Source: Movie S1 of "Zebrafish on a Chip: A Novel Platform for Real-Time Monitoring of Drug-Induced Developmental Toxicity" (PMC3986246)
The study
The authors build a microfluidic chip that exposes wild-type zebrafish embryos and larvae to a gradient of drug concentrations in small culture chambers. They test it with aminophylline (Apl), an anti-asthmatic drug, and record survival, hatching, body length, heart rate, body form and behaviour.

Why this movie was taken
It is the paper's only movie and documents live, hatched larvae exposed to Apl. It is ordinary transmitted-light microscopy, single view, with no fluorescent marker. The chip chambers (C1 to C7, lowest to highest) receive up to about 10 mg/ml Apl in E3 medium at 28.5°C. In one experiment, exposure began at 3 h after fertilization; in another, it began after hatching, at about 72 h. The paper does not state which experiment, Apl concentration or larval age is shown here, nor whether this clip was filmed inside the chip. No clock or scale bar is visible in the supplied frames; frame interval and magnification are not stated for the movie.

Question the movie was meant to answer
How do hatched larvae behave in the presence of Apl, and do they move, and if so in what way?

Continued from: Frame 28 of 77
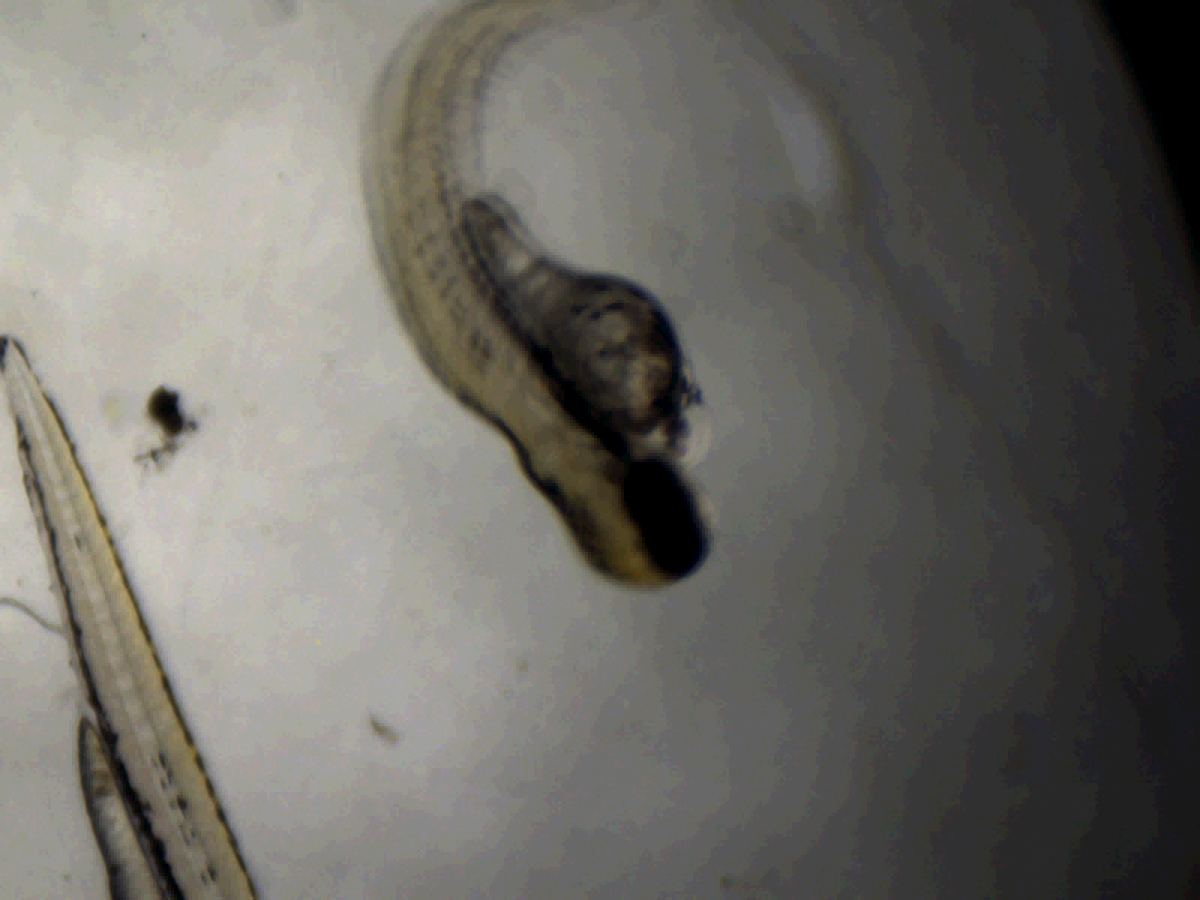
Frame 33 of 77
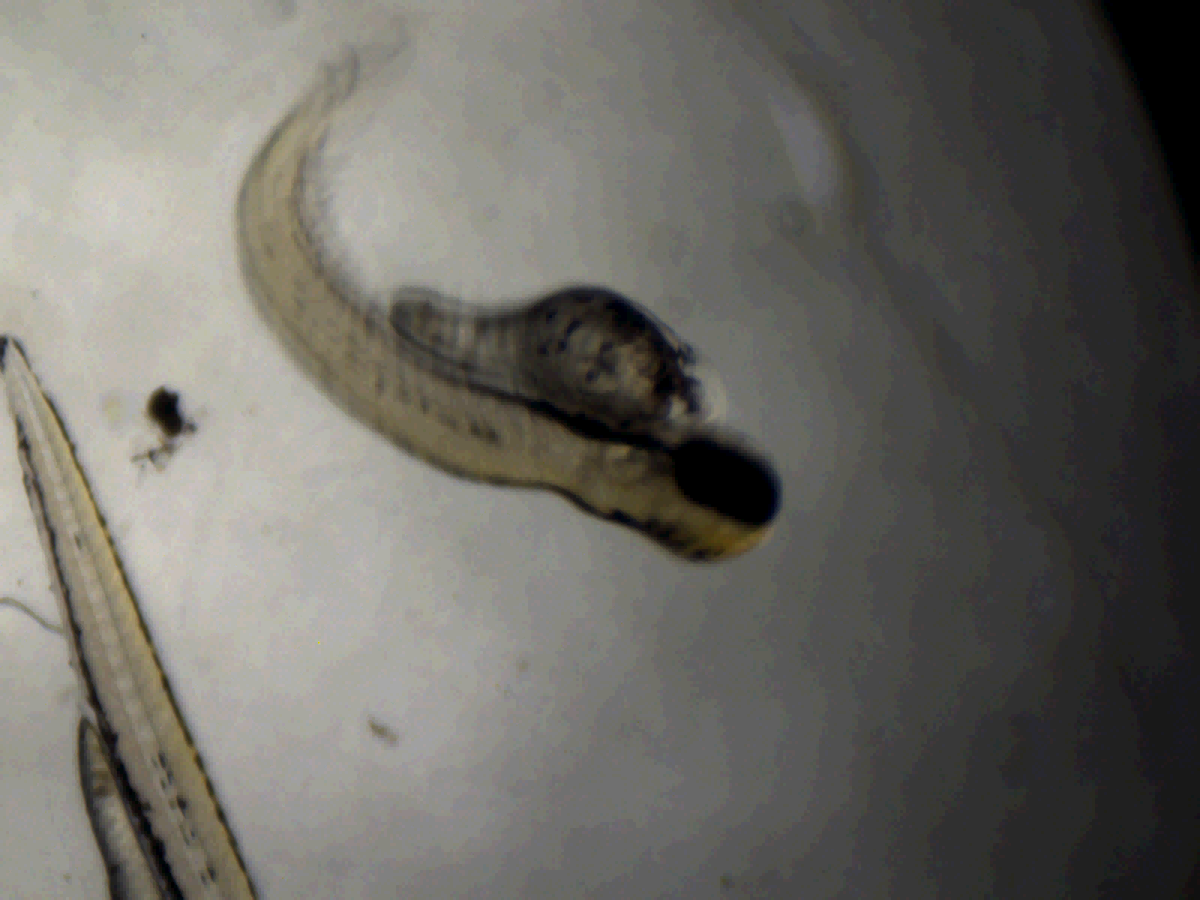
The larva's motor circuits fall quiet and then trigger another strong bout. After about 10 degrees more turning, it rests for roughly four frames, slightly longer than most earlier pauses, then swings about 25 degrees within a single frame interval. The head again moves toward the belly side and the tail toward the back while the yolk stays almost in place, so muscle force still goes into pivoting.

This bout gives no further support to a head-to-tail order: no head-first step appears, and the tail tip and yolk extension are smeared more than much of the head. The start may simply have fallen between frames.

During the long rest the head drifts back toward the dorsal side very slightly, but the trunk holds the same smooth curve, with sharp melanophore stripes and a creased fin fold inside the bend. Relaxing muscle would be expected to let a flexible body straighten, so a fixed axial deformity remains the likelier explanation, though tonic contraction is possible. The turn also brings the tail end back into view, showing that the curve continues nearly to the tip.

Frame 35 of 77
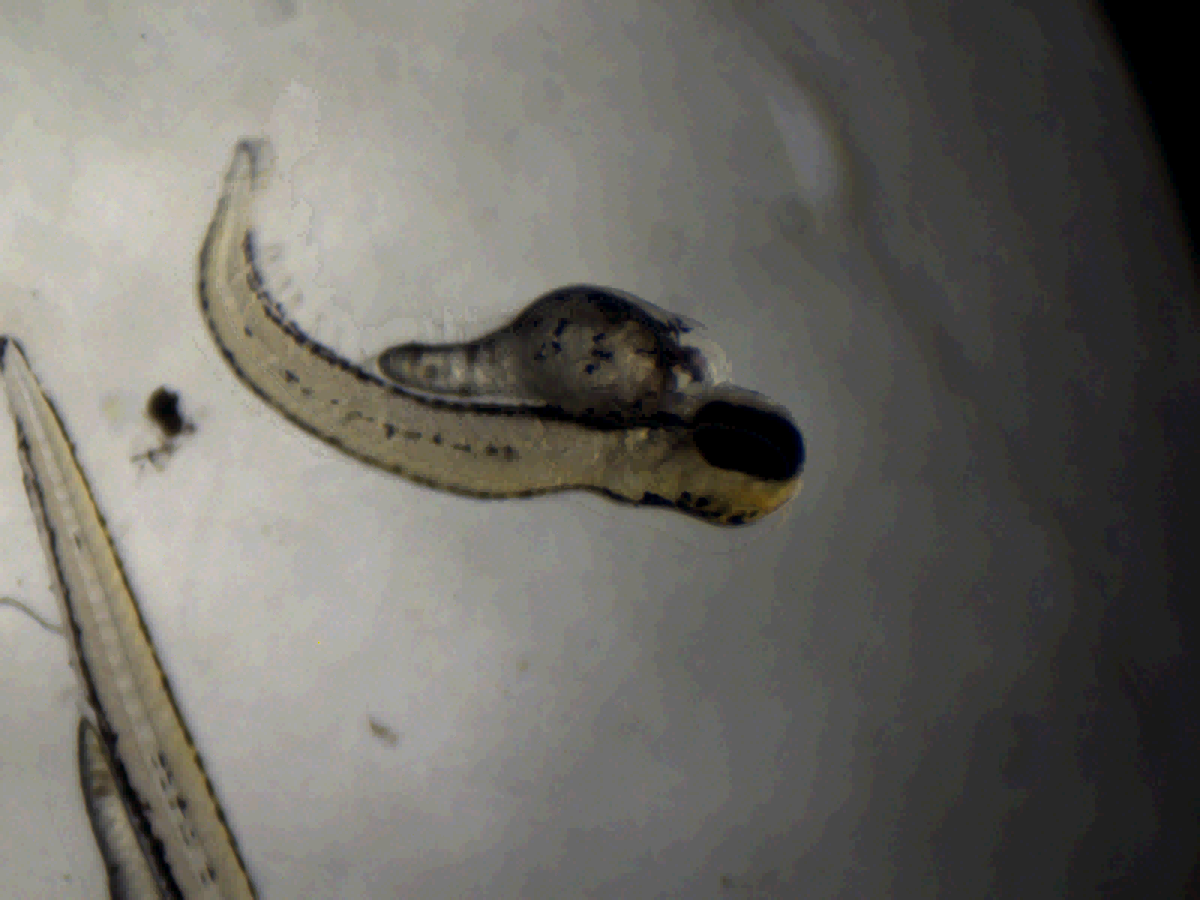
The larva's bout is winding down: drive to the trunk muscles is probably falling and water drag is braking the turn. After the 25-degree swing, the body rotates about 9 degrees and then about 6, roughly 15 in total and in the same sense, while the outlines become crisp. The yolk again stays almost in place, so little forward travel results. Weak residual strokes or brief coasting could each produce this slow phase.

The head, trunk and tail turn together and keep nearly the same curve as the movement eases. That fits a bent axis carried around as a unit, though sustained contraction could also hold it.

The sharper side view shows a narrow clear gap between the yolk extension and the trunk, supporting real separation there. No gas-filled swim bladder is evident. In other work it inflates around four to five days, so its absence fits a young larva and may contribute to lying on its side. The clear bulge over the heart persists.

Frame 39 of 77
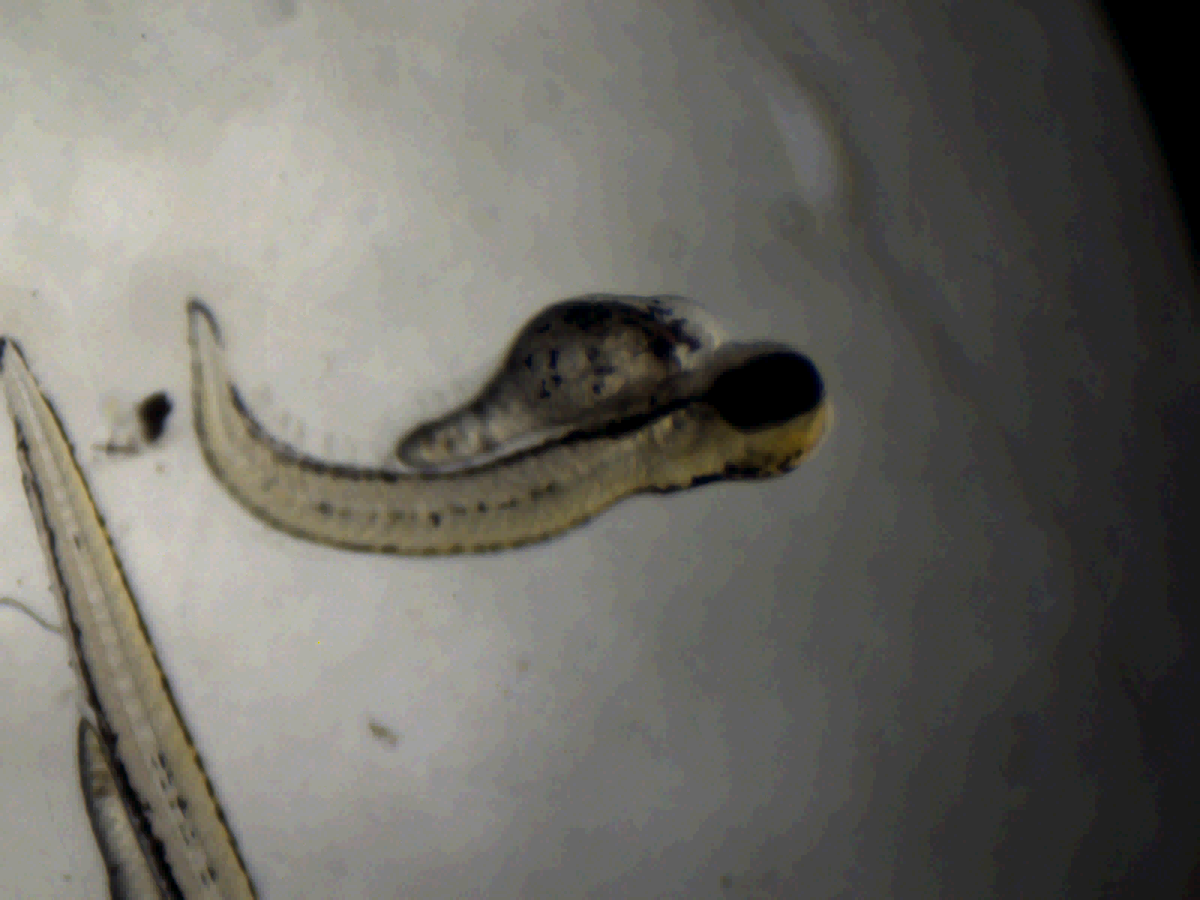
The larva's motor circuits fall silent and then fire another bout. The residual turning stops, the body lies almost motionless for about three frames, and it then swings roughly 20 to 25 degrees within a single frame interval. The head again goes toward the belly side and the tail toward the back, while the yolk moves little. The directional bias therefore persists after a full stop, as a bent body would probably produce, although a biased motor command remains possible.

The debris beside the tail twists and shifts slightly with this swing, while the neighbour and a more distant particle stay put. The tail is therefore probably pushing water locally, which supports self-powered movement over bulk flow.

At rest, the notochord shows as a pale rod curving smoothly inside the tail toward its tip. The bend thus involves the axial skeleton as well as the soft tissue, consistent with a fixed deformity, though sustained muscle contraction could also bend a flexible notochord. The clear bulge over the heart persists.

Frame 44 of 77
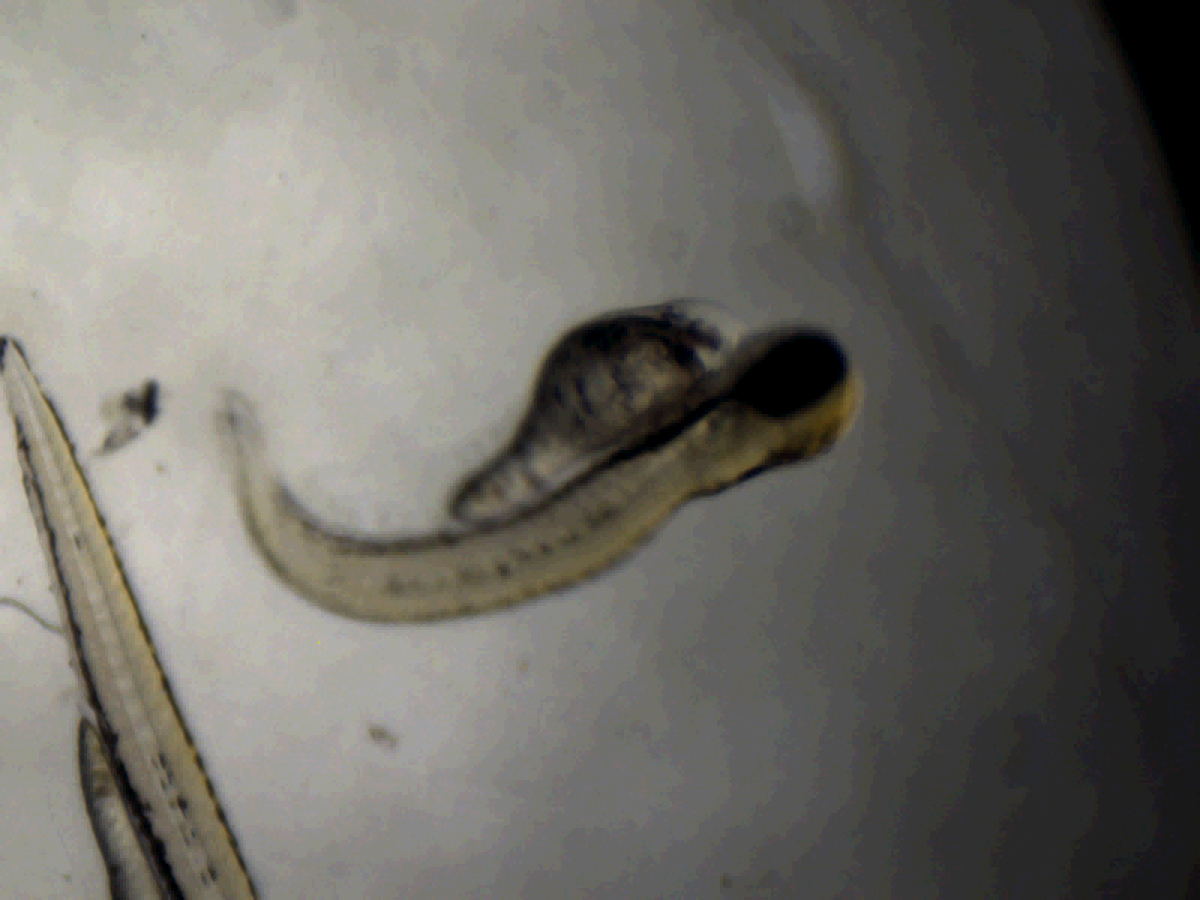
The larva's motor circuits stay quiet for about five frames, the longest rest so far, and then drive the trunk muscles again. The body turns roughly 14 degrees in one frame interval, with the head again toward the belly side and the tail toward the back. The tail tip is the most smeared part, so the movement is probably caught in progress. This time the whole body, yolk included, also shifts slightly headward, by about a twentieth of its length, so the bout gives a little thrust as well as pivoting.

The previous 20-degree swing had stopped by the start of this rest. Water drag therefore halts this small body quickly, which makes weak residual strokes likelier than coasting in the earlier slow turns. During the rest the head settles back toward the dorsal side, turning the body by only a degree or so in reverse while the tail tip stays put. With the muscles quiet, this is probably passive settling or a small roll.

Throughout the long rest the tail's curve does not relax, and the ventral fin fold stays ragged or pleated inside it. A fixed axial deformity remains the better explanation, although tonic contraction is not excluded. One longer pause is too little to show fatigue or a drug effect.

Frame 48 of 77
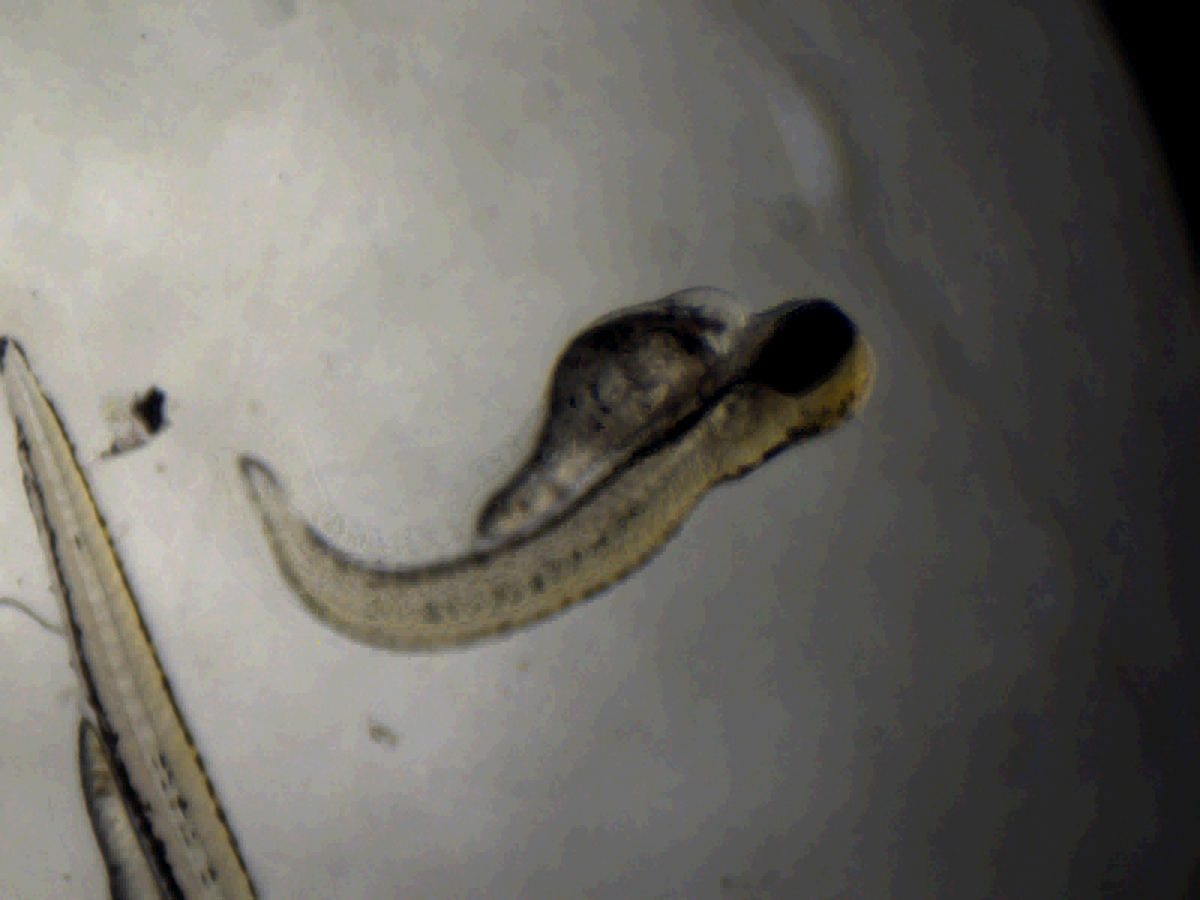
The larva finishes one bout, rests briefly and then appears to start another. The earlier turn slows to roughly 5 degrees, then less than 1, with the head still moving toward the belly side and the tail toward the back. The body then holds still for about a frame, so drive to the trunk muscles has probably stopped and water drag has ended the rotation.

The next movement is caught just as it begins: the mid-trunk shifts toward the back and blurs, the tail tip moves slightly, and the head barely moves. This need not mean that the mid-trunk leads. In earlier bouts the head or the tail seemed to move first, whichever the camera read last, and here the mid-trunk lies in that part of the picture. The slightly deeper curve is therefore probably a turn recorded part-way rather than active flexion of the bend, although a small roll or a left-right stroke along the viewing direction could contribute.

At rest, oblique muscle-segment boundaries show along the trunk, so segmentation looks preserved there despite the bend. The clear bulge over the heart persists, but no heartbeat can be read.

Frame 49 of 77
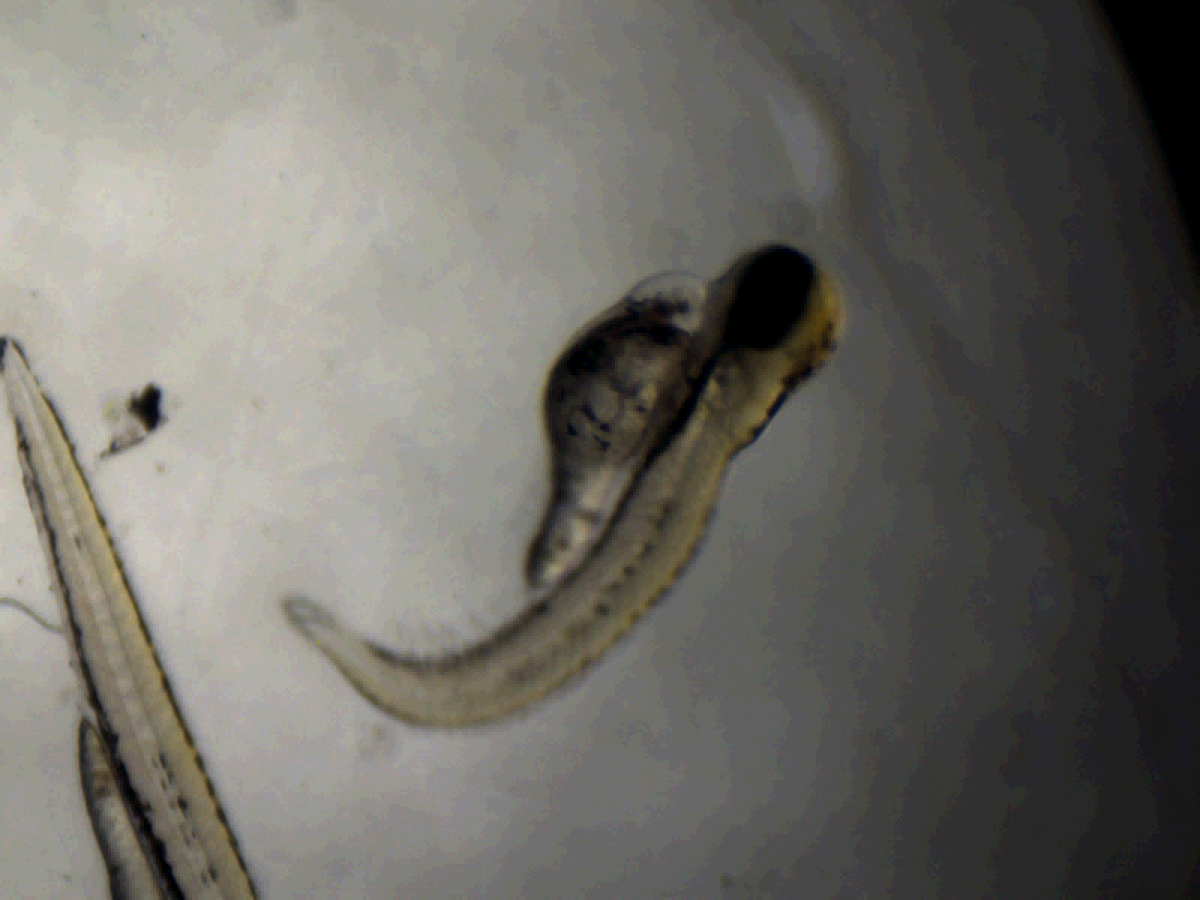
The bout that was just starting in the last frame now drives a full turn: the body swings about 20 degrees within one frame interval, again with the head toward the belly side and the tail toward the back. The yolk moves only slightly, and the neighbour and larger debris barely shift, so the larva's own muscle is still mainly producing pivoting.

The head, yolk extension and tail tip all rotate by nearly the same angle, and the distance from eye to tail tip hardly changes. The bent axis is therefore carried round almost as a unit. The slight deepening of the curve at the start did not grow during this turn, which fits a turn caught part-way through the camera's readout better than active flexion. Left-right beats along the viewing direction probably supply the force, but cannot be seen directly.

Most outlines are already fairly crisp, including the pleated fin fold inside the bend, so the fastest stroke probably fell between frames. The clear bulge over the heart persists.

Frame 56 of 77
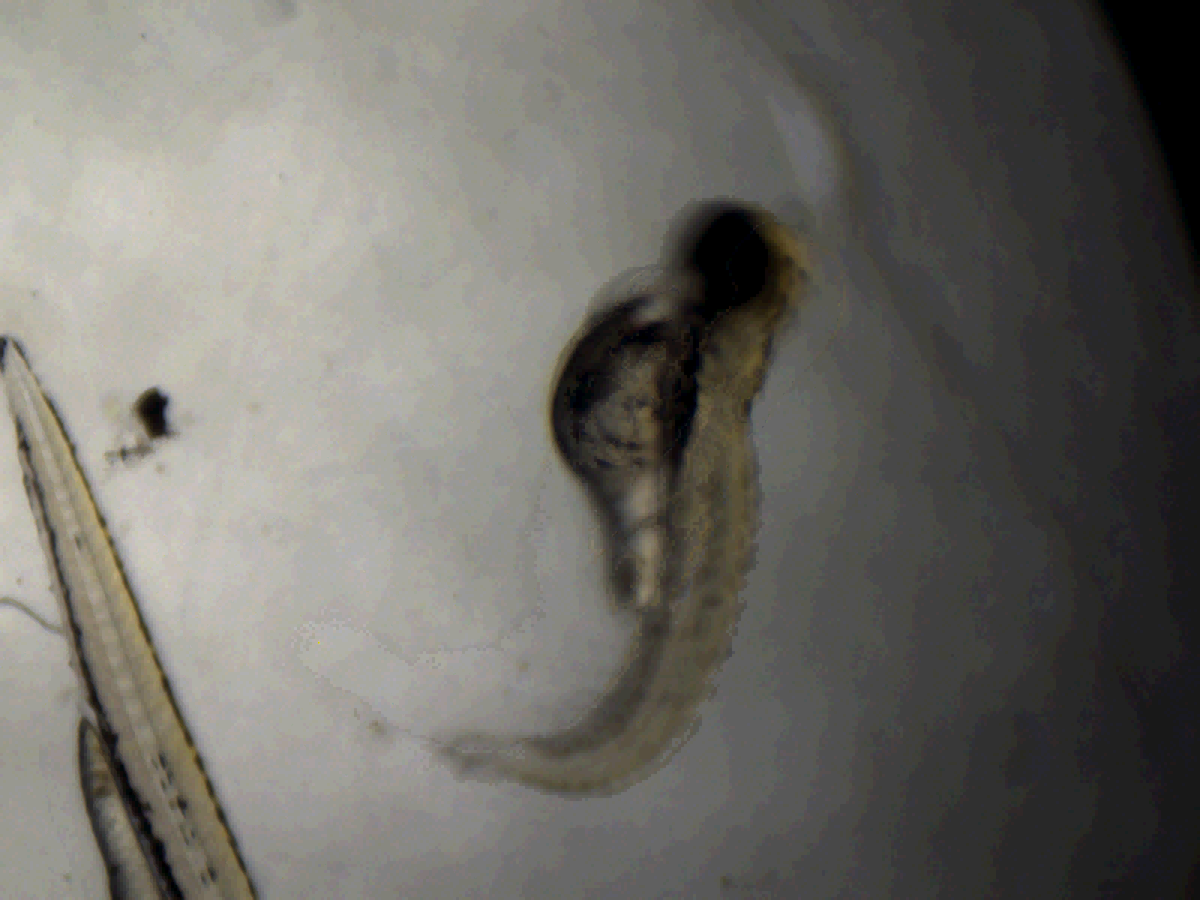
The larva's motor circuits let the last turn fade, stay quiet for about five frames, as long as the longest earlier rest, and then fire another strong bout. The body turns about 7 degrees more before stopping, then swings about 20 degrees in one frame interval, again with the head toward the belly side and the tail toward the back. The yolk stays nearly in place and the eye-to-tail distance barely changes, so muscle force again pivots a lastingly bent body.

This bout's onset gives no support to a head-to-tail order: the trunk and tail blur while the head and yolk are still fairly sharp. The larva has turned roughly half a circle since the head-first onsets, so camera readout probably explains both orders, although the tail also simply moves farthest.

During the rest, the second eye gradually emerges from behind the first and an otolith shows again in the ear. The larva therefore rolls slowly while its trunk is otherwise still, probably settling passively after the turn tipped it onto its side. A clear slit separates the yolk extension from the trunk. A faint edge along the extension's belly side persists without motion; it is probably the thin median fin fold.

